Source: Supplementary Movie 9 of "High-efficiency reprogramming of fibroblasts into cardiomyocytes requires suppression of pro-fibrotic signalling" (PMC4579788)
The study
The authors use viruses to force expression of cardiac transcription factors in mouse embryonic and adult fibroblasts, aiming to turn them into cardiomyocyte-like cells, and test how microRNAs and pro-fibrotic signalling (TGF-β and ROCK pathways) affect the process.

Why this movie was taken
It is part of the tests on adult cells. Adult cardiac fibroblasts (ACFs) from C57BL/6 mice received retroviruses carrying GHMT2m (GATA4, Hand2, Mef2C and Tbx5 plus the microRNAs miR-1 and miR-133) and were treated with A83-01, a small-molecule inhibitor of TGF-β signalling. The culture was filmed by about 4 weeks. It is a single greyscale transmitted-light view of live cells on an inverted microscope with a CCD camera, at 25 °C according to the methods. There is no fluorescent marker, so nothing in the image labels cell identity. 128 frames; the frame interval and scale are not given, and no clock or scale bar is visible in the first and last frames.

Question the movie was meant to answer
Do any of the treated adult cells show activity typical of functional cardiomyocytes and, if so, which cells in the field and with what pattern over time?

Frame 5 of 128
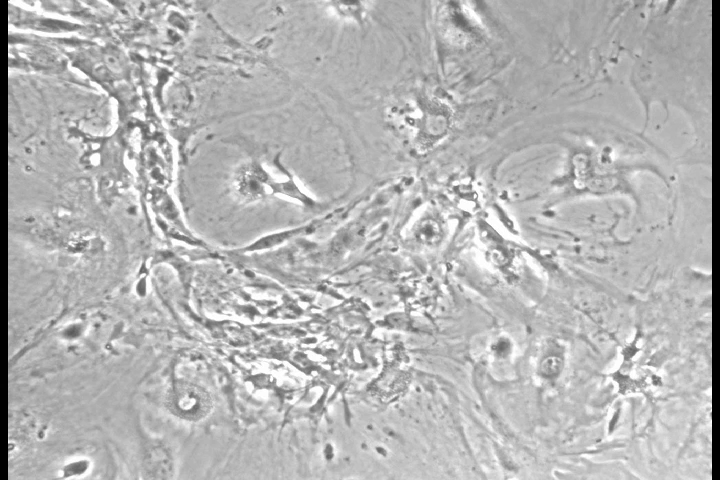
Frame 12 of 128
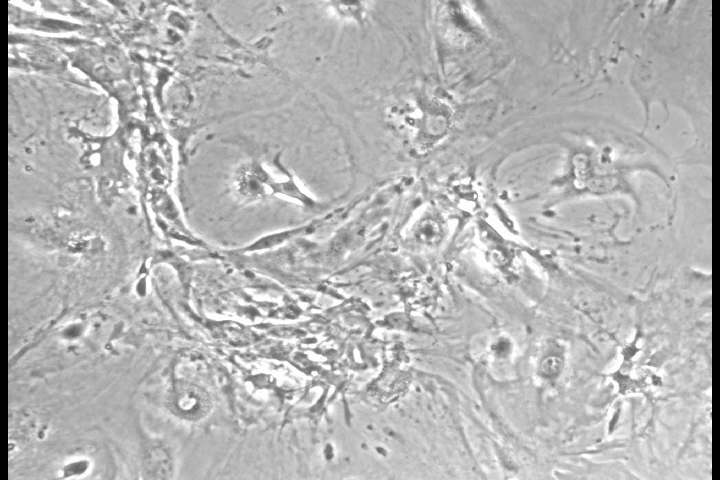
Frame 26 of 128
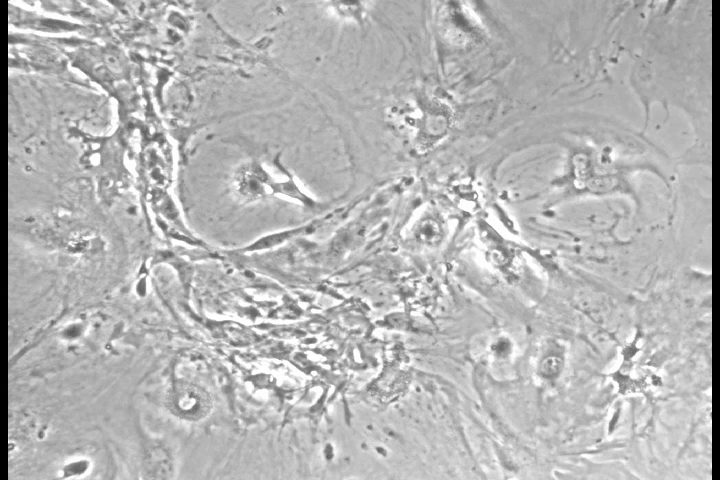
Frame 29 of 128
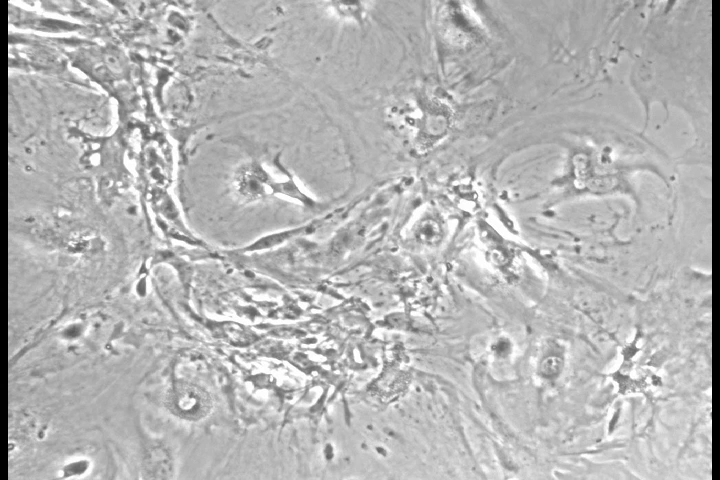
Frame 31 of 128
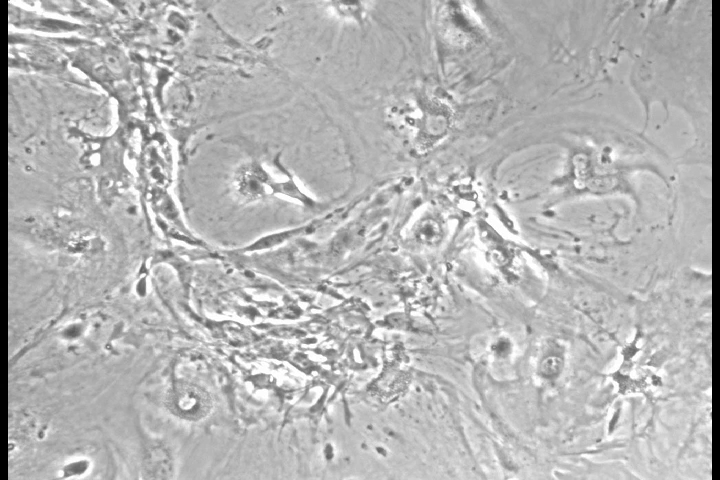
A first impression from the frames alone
A slow contraction front runs one way down the cord and takes about 7–8 frames to arrive on every beat that gets through. The frames show five beats, all starting at the upper end. Peak shortening there falls near frames 6, 30, 54, 88 and 113. When the front reaches the lower cord, it arrives near frames 13–15, 62, 95 and 120–121, about 7–8 frames later each time. The intervals before the last three of these beats were 24, 34 and 25 frames. Established knowledge: action potentials crossing working gap junctions would engage so short a path almost at once, whereas calcium waves are slow. Inference: a self-renewing release wave with a fixed speed probably drives the front. A passive pull should move all parts together and would not give a repeatable delay as long as the twitch itself. The surprising part is a slow front at multicellular scale in reprogrammed adult cells, although the cord could hide one long cell or a syncytium. Recording at 25 °C could slow it further.

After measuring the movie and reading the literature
Slow contraction wave crawls along reprogrammed heart-like cells
In one cord of fibroblasts turned into heart-like cells, all five filmed beats start near the upper end and creep downwards as a narrow band of shortening, then pause or die out at about the same point partway down.

No calcium, voltage, membrane stain, frame interval or scale accompanies this movie, so what carries the wave cannot be tested here. What can be seen is clear. In one cord of adult cardiac fibroblasts driven toward a heart-muscle fate, a narrow band of shortening starts near the upper end and travels down in 5 of 5 beats, at roughly 10-13 px per frame. It reaches the lower cord clearly in 3 of 5 beats, 7, 8 and 7 frames after the top. Beat 2 never arrives. Beat 5 is weak and coincides with a compression key frame, so the first reader's fourth arrival is not secure.

The delay is not made by the analysis. A simultaneous contraction imposed on the same cord is read back with no lag, a uniform imposed wave is read back without a step, and simple frame differences show the same order. Another movie, s7, is mainly in-phase by the same approach.

The reader's 'fixed speed' needs correcting. After about 60 px of smooth travel the front pauses about 3-4 frames near one place, which is also where beat 2 dies. Stretch does not explain who passes: the failed beat stretched the lower cord as much as the others. The lower segment's rest time is consistent with recovery from its last firing, but this is four responses, one insecure, with similar delays at 33 and 49 frames. Beat 3 also has a lower site firing before the front arrives, and beat 2's mid-cord twitch is slightly the weakest, so a fading wave is an alternative.

Similar travelling bands occur at one site in s4, embryonic fibroblasts without A83-01 listed. Thus neither adult origin nor the drug is required, but two sites in two movies say nothing about how common this is.

A calcium-release wave in a long cell or joined unit is the best inference (about 0.65): for plausible scales and beat rates the front is far slower than usual cardiac conduction and near the 118 micrometre/s of myocyte calcium waves. The culture condition raises Ryr2 mRNA, which permits it. Weakly coupled electrical hops are the main rival (0.25). The paper's calcium movie shows clusters filling within 1-2 frames of 0.47 s, which does not support a slow wave there but is too coarse to decide.

The passages and figures examined report only that cells beat. The nearest paper opened, PMC9842683, has slow waves in damaged native myocytes that did not cross to neighbours. This is a new case of a known kind, and a caution that 'beating' here can be slow and incomplete activation.

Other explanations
1. Action potential crossing very weakly coupled cells, a delay at each hop (about 0.25). For: pause and failure at one place; Cx43 in MEF iCMs (Fig. 6a). Against: smooth motion over about 60 px above the step and up to 150 px in s4. Untested: voltage.
2. Simultaneous activation with slower or weaker shortening lower down (about 0.05). For: the lower part is stretched during every upper twitch. Against: narrow band, each point shortens below rest, and the lower part is silent in beat 2 although the upper twitch is alike (-0.114 against -0.097 to -0.116).
3. Stretch-triggered firing of the lower cell (about 0.04). For: lower stretch of 0.022-0.029 precedes every beat. Against: beat 2, which failed, had as much stretch (0.026) as beats that passed (0.024, 0.029, 0.025).
4. Passive pull from the cluster or neighbours (under 0.02): it would not make each point shorten in turn; the strongest cluster points beat at about 17 frames.
5. Codec or tracking artefact (under 0.02 for beats 1-4): imposed synchronous motion gives no lag and raw frame differences agree. For beat 5's lower event this is not excluded.
A weaker mid-cord twitch may explain the beat 2 failure: its mid-segment strain was the smallest of five (-0.043 against -0.046 to -0.058), so conduction may have been fading already.

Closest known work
Nearest: PMC9842683 (opened by passages). Same: slow calcium waves with oscillatory contraction, one- or two-way, 117.8 +/- 23.2 micrometre/s. Differs: saponin-damaged native rat myocytes; waves did not extend to neighbours. Left as new: a travelling contraction band in fibroblast-derived cells, in one adult-derived cord and one embryonic-derived site, with a pause and occasional failure.
PMC6062622 (opened by passages): calcium waves synchronising across myocytes in rat trabeculae under isoproterenol plus caffeine; native tissue, no stepwise front.
PMC3935923 (opened by passages): mouse iCMs with a TGF-beta inhibitor, including adult fibroblasts, with movies of beating and of synchronous groups; no travelling wave found in the passages.
PMC5223186 (opened by passages): human reprogrammed cells with calcium transients, no spontaneous contraction.
PMC7758443 (not opened; search text): model of strain aiding calcium waves.
Slow waves of calcium and contraction in single myocytes are established knowledge. My keyword searches found none in iCMs, but the search was limited to openly licensed titles and abstracts.

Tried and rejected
Fixed speed along the whole cord: rejected, there is an extra pause near s=120 that a synthetic uniform wave does not produce. Arrival at 120-121 in beat 5: not secure, coincides with key frame 121. False lag from tracking: rejected by a synthetic synchronous contraction and raw differences. Stretch trigger: beat 2 stretched as much but failed. Front entering the cluster: not traced past s about 185. Need for adult origin or A83-01: rejected by the s4 site. Calcium test in s8: too coarse. Absolute speed: not obtainable.

